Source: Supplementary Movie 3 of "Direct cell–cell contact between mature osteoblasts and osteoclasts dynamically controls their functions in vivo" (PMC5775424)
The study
The authors use intravital two-photon microscopy through the skull bone of living, anaesthetised mice to film bone-forming mature osteoblasts and bone-resorbing mature osteoclasts together, and test how intermittent parathyroid hormone (PTH) affects their arrangement and interaction.

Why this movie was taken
It is the untreated control for matching movies of mice given PTH for 1, 3 or 6 weeks. The mouse is a female Col2.3-ECFP/TRAP-tdTomato double reporter. Cyan: mature osteoblasts (ECFP). Red: mature osteoclasts (tdTomato). Blue: bone tissue (second harmonic generation). Yellow is not a dye: software adds it where cyan and red voxels co-localise in 3D. One field is shown, as projections of image stacks (1 µm steps, 50-150 µm below the bone surface), taken every 5 min according to the methods. The printed clock runs from 0:00:00 to 8:00:00 (h:min:s). The first frame has blue and no yellow, the last has yellow and no blue; the same recording is probably played first as acquired, then after analysis, so the clock may restart. Scale bar 100 µm.

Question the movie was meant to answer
In untreated bone, how are the two cell types arranged relative to each other, and do they touch, where, how often and for how long?

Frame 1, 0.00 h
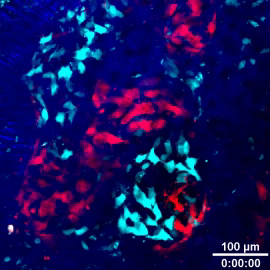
Bone surfaces in the skull are remodelled by two cell types: osteoblasts, which come from mesenchymal cells and lay down collagen matrix, and osteoclasts, multinucleated cells of the monocyte lineage that dissolve it with acid and proteases. Other work shows that they influence each other through secreted factors such as RANKL and may also signal by direct contact. How often they meet in living bone is less clear, and this untreated mouse provides the baseline against which PTH will be judged.

At the start, the two populations hold largely separate territories. ECFP-positive osteoblasts form patches of polygonal or elongated cells, while TRAP-tdTomato osteoclasts crowd into their own groups tens of micrometres away, suggesting that neighbouring stretches of surface are in different remodelling phases. The main exception is a rounded region with little collagen signal, probably a marrow cavity, where osteoblasts line much of the edge and branched osteoclasts occupy one side, close enough for contact. Osteoclasts in the central group look plumper and smoother, which might reflect a different activity state. Small, isolated ECFP-positive cells amid the collagen may be osteoblasts becoming embedded as osteocytes.

Overlap in a projection can join cells at different depths, so touching cannot yet be established, and one frame says nothing about its duration.

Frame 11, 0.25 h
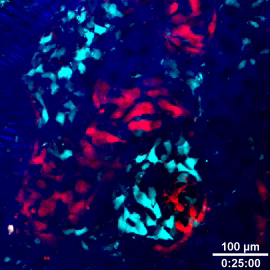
Over these 25 minutes by the printed clock, both populations hold their territories: osteoblasts barely change, while osteoclasts reshape where they sit. The ECFP-positive cells keep their positions and most of their outlines, as expected of matrix-forming cells anchored to bone and to each other. In the central osteoclast group, edges shift and dark gaps between neighbouring cells become clearer, although both reporters and the bone signal dim together by about a tenth, so a focus or excitation change could account for some of that. Beside the marrow cavity, the branched osteoclasts also alter their arms slightly without leaving their side.

This probably reflects actin-driven remodelling of the cell margin. Other intravital work distinguishes resorbing osteoclasts, firmly attached to bone, from loosely attached non-resorbing ones that move along it (PMC6443987), but 25 minutes of small shape changes cannot assign these cells to either state.

No osteoclast crosses into an osteoblast patch. The cavity border remains the most likely contact site, and the close positions there persist, though touching is still unproven in projection.

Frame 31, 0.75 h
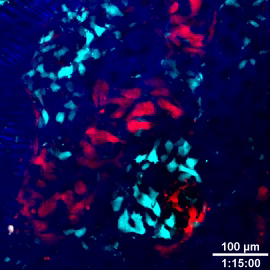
The osteoclasts keep remodelling their edges within their territories, and beside the marrow cavity one of them now draws back from an osteoblast. At 25 minutes by the printed clock, a broad lobe of this osteoclast lay close to the ECFP-positive cells on the lower cavity border. It narrows progressively and by 1:15 has pulled back roughly 15 µm, leaving a wider dark gap. The branched cell above also loses some of its lower bulk. In the central group, two osteoclasts shorten at one end while their bodies stay put, so this is reshaping rather than migration.

Actin-based retraction with loss of adhesion probably drives this, though a small depth shift could contribute, since some thin osteoblast processes along the lower border also fade. Osteoblast bodies hold their places.

If the lobe had been touching the osteoblast, osteoclast shape change alone could end a contact within an hour, without either cell travelling. Projection still cannot show whether they touched.

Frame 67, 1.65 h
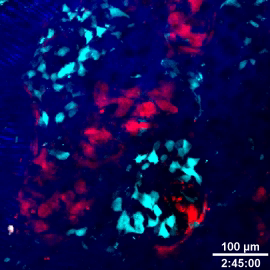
The branched osteoclast in the marrow cavity is withdrawing from the osteoblast-lined side, while its neighbour by the wall stays put. Its arm keeps a substantial body until about 2:00, then thins and breaks into small tdTomato-positive spots. Most of the remaining signal now lies beside the wall osteoclast, which looks broader. The arm was probably retracted by actomyosin and the spots are probably thin branches or fragments left behind; fusion with the neighbour is possible but not shown, and a depth shift could hide part of the arm.

In the central group, one osteoclast loses its pointed tail and another rounds up, while tdTomato signal spreads along the group's upper edge. Osteoblast bodies stay in place, although a few lengthen or change outline slightly.

The separation is not complete: dim ECFP-positive cells remain beside one central osteoclast and the wall osteoclast for these 90 minutes. These are candidates for lasting contact, whereas the moving arm suggests briefer encounters.

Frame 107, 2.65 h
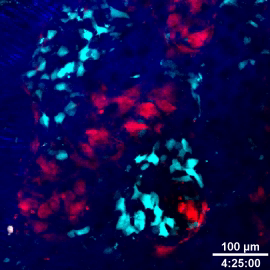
The osteoclast in the marrow cavity finishes consolidating against the wall, widening the gap from the osteoblasts on the opposite side. The tdTomato-positive spots left by its arm dwindle, those farthest out mostly first, until by 4:25 few remain beyond the compact cell body. This fits continued withdrawal or clearance of thin remnants better than renewed outreach. Its strand along the lower wall also becomes thinner and more beaded, though depth shifts could contribute.

The upper osteoclast group reorganises most: tdTomato at its centre falls by about 40% while one cell along its lower side fills out, as if the osteoclasts move bulk toward the rim. In the central group, a small tdTomato-positive patch appears beside one osteoclast from about 3:35; it could be a separated lobe or a cell rising from another depth. Osteoblasts lining the cavity are anchored but not rigid: several narrow, lengthen or flatten in place, probably through slow cytoskeletal remodelling.

The dim ECFP-positive cells beside that central osteoclast and the wall osteoclast persist for these further 100 minutes. Their proximity therefore lasts hours, strengthening them as candidates for stable contact, still unproven in projection.

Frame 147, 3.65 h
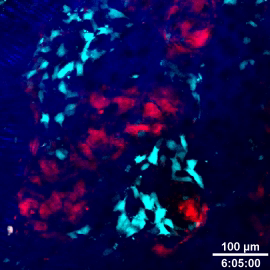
The osteoclasts keep reshaping within their groups over these 100 minutes, and in two places their shape changes maintain or tighten proximity to osteoblasts. In the central group, the small tdTomato-positive patch enlarges and becomes continuous with its neighbour by about 5:15, while that neighbour flattens into a band. This could be a lobe spreading sideways, a cell at another depth overlapping it, or fusion, which projection cannot confirm. The dim ECFP-positive cell stays against the band's lower edge.

At the cavity wall, the compact osteoclast rounds up without reaching back across the gap. Near its lower edge, tdTomato and ECFP signals overlap more between about 4:30 and 5:00 and then hold, making this the strongest contact candidate so far, though the cells could still lie at different depths.

In the upper osteoclast group, a rounded cell fades and the rest take on curved outlines around a dim centre, so the cluster is opening into a ring, unless some cells are shifting in depth. Osteoblasts also remodel in place: one on the upper cavity border extends a taller tip by about 5:15, and others thin or change angle, probably through cytoskeletal rearrangement. Contact could therefore depend on both cells' shapes, without either migrating.

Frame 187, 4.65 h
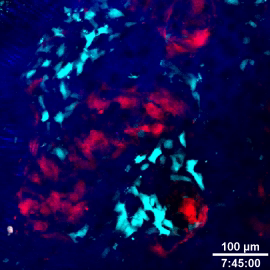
The two populations end this nearly eight-hour stretch in the territories where they began, while osteoclasts redistribute their bulk within them. In the central group, the osteoclast band thins at one end into a tapered tail and gathers its bulk in the opposite lobe, where the small patch had joined it, probably by local actomyosin retraction. The dim ECFP-positive cell remains beneath the thinning part, so their proximity outlasts the shape change. The upper osteoclast group empties further, its centre losing more than half its tdTomato while a band along its lower side stays strong.

At the cavity wall, the compact osteoclast narrows and a dark gap increasingly separates it from the crescent-shaped one against the bone. These two were already distinct before the arm withdrew, and the arm had drawn into the compact cell, so the gap does not show whether that arm was its own extension or a neighbour that fused with it. ECFP signal persists at their lower edge, keeping this the best candidate for lasting contact.

Elsewhere, an osteoclast at the edge of the upper osteoblast patch becomes longer and more prominent beside ECFP-positive cells, by spreading or rising from another depth. Osteoblasts again reshape in place: two on the upper cavity border lose their visible connection.

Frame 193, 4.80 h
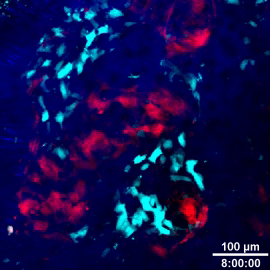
Neither population visibly changes beyond small fluctuations in these last 15 minutes, so osteoclast reshaping here is slow enough to need tens of minutes to hours to alter the arrangement. The cavity-wall osteoclast stays compact and does not reach back toward the opposite osteoblasts, so its withdrawal has lasted for hours rather than being one stroke of a rapid cycle. The dim ECFP-positive cell remains beneath the central osteoclast's tapered tail, and mixed ECFP and tdTomato signal persists at the lower edge of the wall osteoclasts.

Over the eight hours, this untreated bone therefore keeps the two cell types mostly apart, with a few places of long-lasting proximity at their borders. Probably most of their communication here would have to rely on diffusible factors, but that is inference. Whether those few pairs truly touch needs overlap tested within the 3D stacks.

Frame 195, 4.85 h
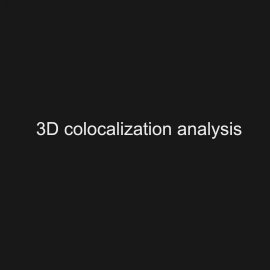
No cells are shown here: a title card announces the 3D co-localisation analysis, so nothing new can be said about the osteoblasts or osteoclasts. The same eight hours will probably be replayed with the clock restarted, so the cells should not be read as having changed between the two parts.

The analysis can now test the candidate contacts. If the osteoblast signal at the lower edge of the cavity-wall osteoclasts and the dim osteoblast beneath the central osteoclast lie at the same depth as their partners, co-localised voxels should persist there. If they are merely stacked, those sites should stay unmarked. The withdrawn lobe and arm should show brief early overlap only if they had reached an osteoblast.

Even shared voxels would mean proximity within the optical resolution, coarsest in depth, rather than proven membrane contact.

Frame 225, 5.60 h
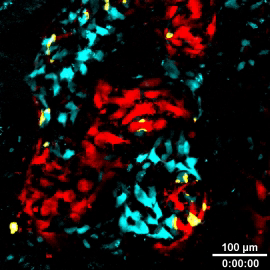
At the replayed starting point, osteoblasts and osteoclasts share voxels only at about twenty small sites, mostly along territory borders and in the upper osteoblast patch, while most cells of both types remain unmarked. Separate territories therefore do not exclude local contact.

In the marrow cavity, overlap forms a narrow strip where the osteoclast lobe meets the lower-border osteoblast, as expected if they abut at the same depth. This supports contact before the lobe withdrew. The tip of the branched arm also overlaps an upper-border osteoblast. The central osteoclast carries thin overlap along opposite edges, with dim ECFP beside both, so one osteoblast may pass behind it or two may flank it.

At the cavity wall, overlap already fills a body about 25 µm across; if this is the site where the two signals increasingly overlapped from about 4:30, that overlap did not first arise then. Such whole-body overlap, like the isolated round body beyond the lower osteoclast group, could instead reflect autofluorescence or one cell carrying both signals.

Duration remains untested in a single time point.

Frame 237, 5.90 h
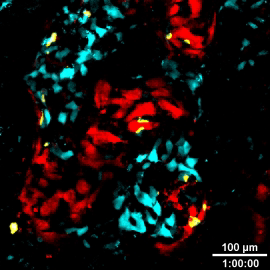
The system shows its first resolved encounter ending: the osteoclast lobe in the marrow cavity parts from the lower-border osteoblast within an hour. Their shared strip has thinned by 0:30 and is gone by 1:00, while a dark gap of nearly 20 µm opens and the osteoblast body stays put. Because the overlap disappears as the lobe withdraws, it was probably real contact or near-contact, ended mainly by osteoclast retraction.

Elsewhere, proximity persists with less overlap in places. The arm's overlap with the upper-border osteoblast about halves, and the wall site shrinks by about a third. The central osteoclast instead keeps overlap along both edges, and the strips become somewhat longer or thicker as its body shortens, so reshaping need not break an association.

Several small sites along the upper osteoblast patch shrink or vanish, while one appears in the upper osteoclast group by 0:30 and remains at 1:00. Short and longer encounters therefore probably coexist, but both reporters and the bone signal dim together by about 15% in this hour, so some losses may be weak signals falling below the analysis threshold. The isolated round body hardly changes, still compatible with autofluorescence.

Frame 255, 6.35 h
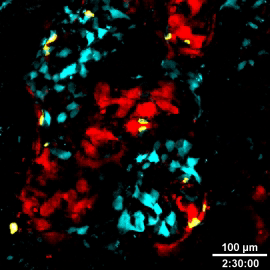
Most osteoblast-osteoclast associations now outlast the osteoclasts' reshaping, while the withdrawing arm loosens another. In the marrow cavity, the branched osteoclast's arm thins and breaks up toward the wall, and the overlap on the upper-border osteoblast persists to 2:00 but is clearly smaller by 2:30. The osteoblast stays in place, so osteoclast retraction probably reduces this contact too, although a small overlap remains.

The central osteoclast keeps overlap along both edges throughout these 90 minutes. The strips become more compact and directly opposed as its body shortens, as if it slides along stationary osteoblast surfaces without releasing them. At the cavity wall, the shared region flattens but persists, and both sites in the upper osteoclast group remain.

In the upper osteoblast patch, one site is lost by 1:30 while another lengthens along its osteoblasts, mostly by 2:00. With little tdTomato visible around it, that growth could reflect faint osteoclast processes or weak signal crossing the threshold. The isolated round body remains unchanged.

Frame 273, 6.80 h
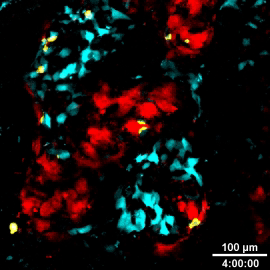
The cavity osteoclast completes a second separation: its overlap with the upper-border osteoblast shrinks by 3:00, is a small remnant at 3:30 and is gone by 4:00. Over the same period its hooked arm breaks into spots and the cell condenses toward the wall. The osteoblast stays in place, slightly flatter, so osteoclast withdrawal probably ended this association, which lasted hours rather than the under-an-hour encounter at the lower border.

The central osteoclast keeps both of its opposed strips, which now curve around one end of the cell as its outline changes. Persistent adhesion could explain this, or simply tight packing against anchored osteoblasts. The tdTomato-positive patch emerging beside it carries no overlap. The large wall site and both upper-group sites also remain.

In the upper osteoblast patch, the lengthened site separates into pieces, and a new one marks an osteoblast only at 4:00. Other small sites come and go between time points, including one along the wall crescent, so their lifetimes are unreliable near the analysis threshold.

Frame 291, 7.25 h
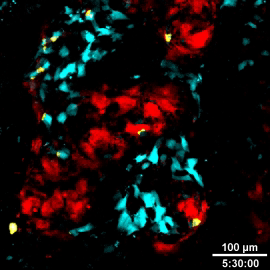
The central osteoclast's two long-lived associations become intermittent as it flattens into a band. Both strips of overlap vanish at 4:30, although dim ECFP stays beside both edges. The lower one returns at 5:00 and remains at 5:30, slightly smaller; the upper one is absent at all three times. The osteoclast's own signal there dips by nearly a fifth at 4:30 and partly recovers at 5:00, so the simultaneous loss is probably weak signal falling below the analysis threshold rather than two releases. The upper absence may be more than that, because the thinning band now lies below that ECFP signal, but three time points cannot show that the association has ended.

The tdTomato-positive patch beside it expands to meet it by 5:30, without new overlap. In the upper osteoclast group, the inner site lasts to 5:00 and is lost by 5:30, while the outer one persists, as it has since 0:00. The cavity-wall site also persists, more compact. Along the upper osteoblast patch one site has now lasted at least 90 minutes and two others, at its opposite ends, have been marked at every time point, so some of these weaker contacts are stable. Beyond the lower osteoclast group, a faint point of overlap marks one end of an elongated osteoblast from 4:30.

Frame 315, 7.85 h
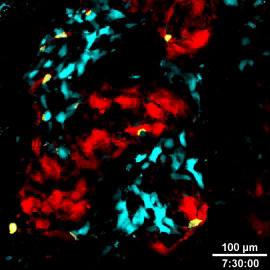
Osteoclasts now form encounters as well as ending them. At the edge of the upper osteoblast patch, a tdTomato-positive process becomes elongated toward ECFP-positive cells. Shared voxels appear there at 6:30 and thicken by 7:30, probably as an actin-driven protrusion meets anchored osteoblasts. Beyond the lower osteoclast group, a thin osteoclast meets one end of an elongated osteoblast: overlap that had been only a faint point since 4:30 widens at 6:30 into a strip about 15 µm long and remains through 7:30. That osteoblast shortens and tilts, so both cells may shape this contact.

The central osteoclast carries no overlap at 6:00, shows both strips at 6:30 and 7:00, then keeps only the lower one, curved around the dim osteoblast. The osteoblasts stay beside it throughout, so close apposition hovering near the analysis threshold fits best, although true release and re-contact remain possible.

The cavity-wall site elongates, and the outer upper-group site persists. Small spots on the cavity osteoblasts and the wall osteoclast come and go within an hour.

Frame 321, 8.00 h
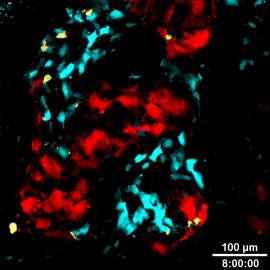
The two populations finish as they began, largely segregated, with contacts mainly where their territories meet. At 8:00 the central osteoclast carries no overlap, yet the dim osteoblast still lies against its lower edge. The osteoclast's signal over that osteoblast has fallen by about a third since 7:00 as the band thins, so it may be withdrawing there; since this overlap has vanished and returned before, a lasting separation cannot be claimed.

The cavity-wall site, present at every time point shown, splits into two smaller pieces. That change, unlike the constant isolated round body, favours a shifting interface between cells over autofluorescence there. The outer site in the upper osteoclast group, also present throughout, is smaller. The newer associations, at the edge of the upper osteoblast patch and beyond the lower osteoclast group, both persist, while another site in that patch enlarges. A small spot on a lower-border cavity osteoblast, marked at 7:00 but not at 7:30, is back.

In this untreated field, then, encounters are few and range from under an hour to the whole recording. Osteoclast reshaping against mostly stationary osteoblasts probably sets much of that range, although shared voxels cannot prove membrane contact or signalling.

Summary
In this untreated bone, osteoblasts and osteoclasts keep separate territories and meet mainly at the borders. Osteoblasts stay largely anchored while changing outline; osteoclasts redistribute their bulk within their groups over tens of minutes to hours, probably through actin-driven spreading and retraction. Replay of the same eight hours with 3D analysis shows what this does to contacts. In the marrow cavity, an osteoclast lobe parts from a lower-border osteoblast by 1:00, and the arm's overlap with an upper-border osteoblast halves in the first hour and is gone by 4:00, after which the cell stays compacted against the wall. The wall site and one site in the upper osteoclast group carry overlap at every time point shown. The central osteoclast keeps two opposed strips to 4:00, then overlap that comes and goes as it flattens, absent at 8:00. Newer encounters grow beyond the lower osteoclast group, from a faint point at 4:30 to a strip at 6:30, and appear at the edge of the upper osteoblast patch at 6:30; both persist to the end. Shared voxels mean closeness within optical resolution, not proven membrane contact.

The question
The movie answers partly. The arrangement is clear: both the first recording and the replay, from 0:00 to 8:00, show largely segregated groups, and another untreated field from the same study (Supplementary Movie 1) looks similarly segregated. Overlap is confined to about twenty small sites at 0:00 and roughly ten to fifteen at later times, mostly at territory borders and along the upper osteoblast patch. Replay frames show durations from under an hour (cavity lobe, 0:00 to 1:00), through three and a half to four hours (cavity arm), to all eight (cavity wall, outer site of the upper osteoclast group, and two small sites on the upper osteoblast patch). Whether cells truly touch is not settled, because depth resolution is coarse and weak signals cross the analysis threshold; all signals also dim by about 15% in the first hour, which may exaggerate early losses. One field, shown half-hourly in the replay, cannot give a reliable frequency, and says nothing about PTH.

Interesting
Osteoclast retraction ended the two clearest encounters while osteoblast bodies stayed put. Osteoclasts may therefore set contact lifetime. In culture it is osteoblasts that recoil from osteoclasts, through semaphorin 4D and Plexin-B1 (PMC5482063), so the roles here look different. I am moderately confident, from two events by one cell group. Tracking both membranes in 3D, with local or acute inhibition of actomyosin, would test it.

The upper osteoclast group goes from a cluster to curved bands around a dark centre: its central tdTomato falls about fivefold between 2:30 and 8:00 while its lower side brightens. A similar ring lies below the central group at 2:30. Osteoclasts may be arranging around a vessel, a pit or an unlabelled cell. Confidence is low, since depth shifts could contribute. A vascular dye, an acid-sensing bone probe and single-plane views would distinguish these.

The isolated round body looks whitish in the first part, so it emits in several channels, and it keeps its place and size for eight hours while slowly dimming. It is probably an autofluorescent cell or debris, which would inflate contact counts. I am fairly confident; spectral imaging or a reporter-negative mouse would test it.

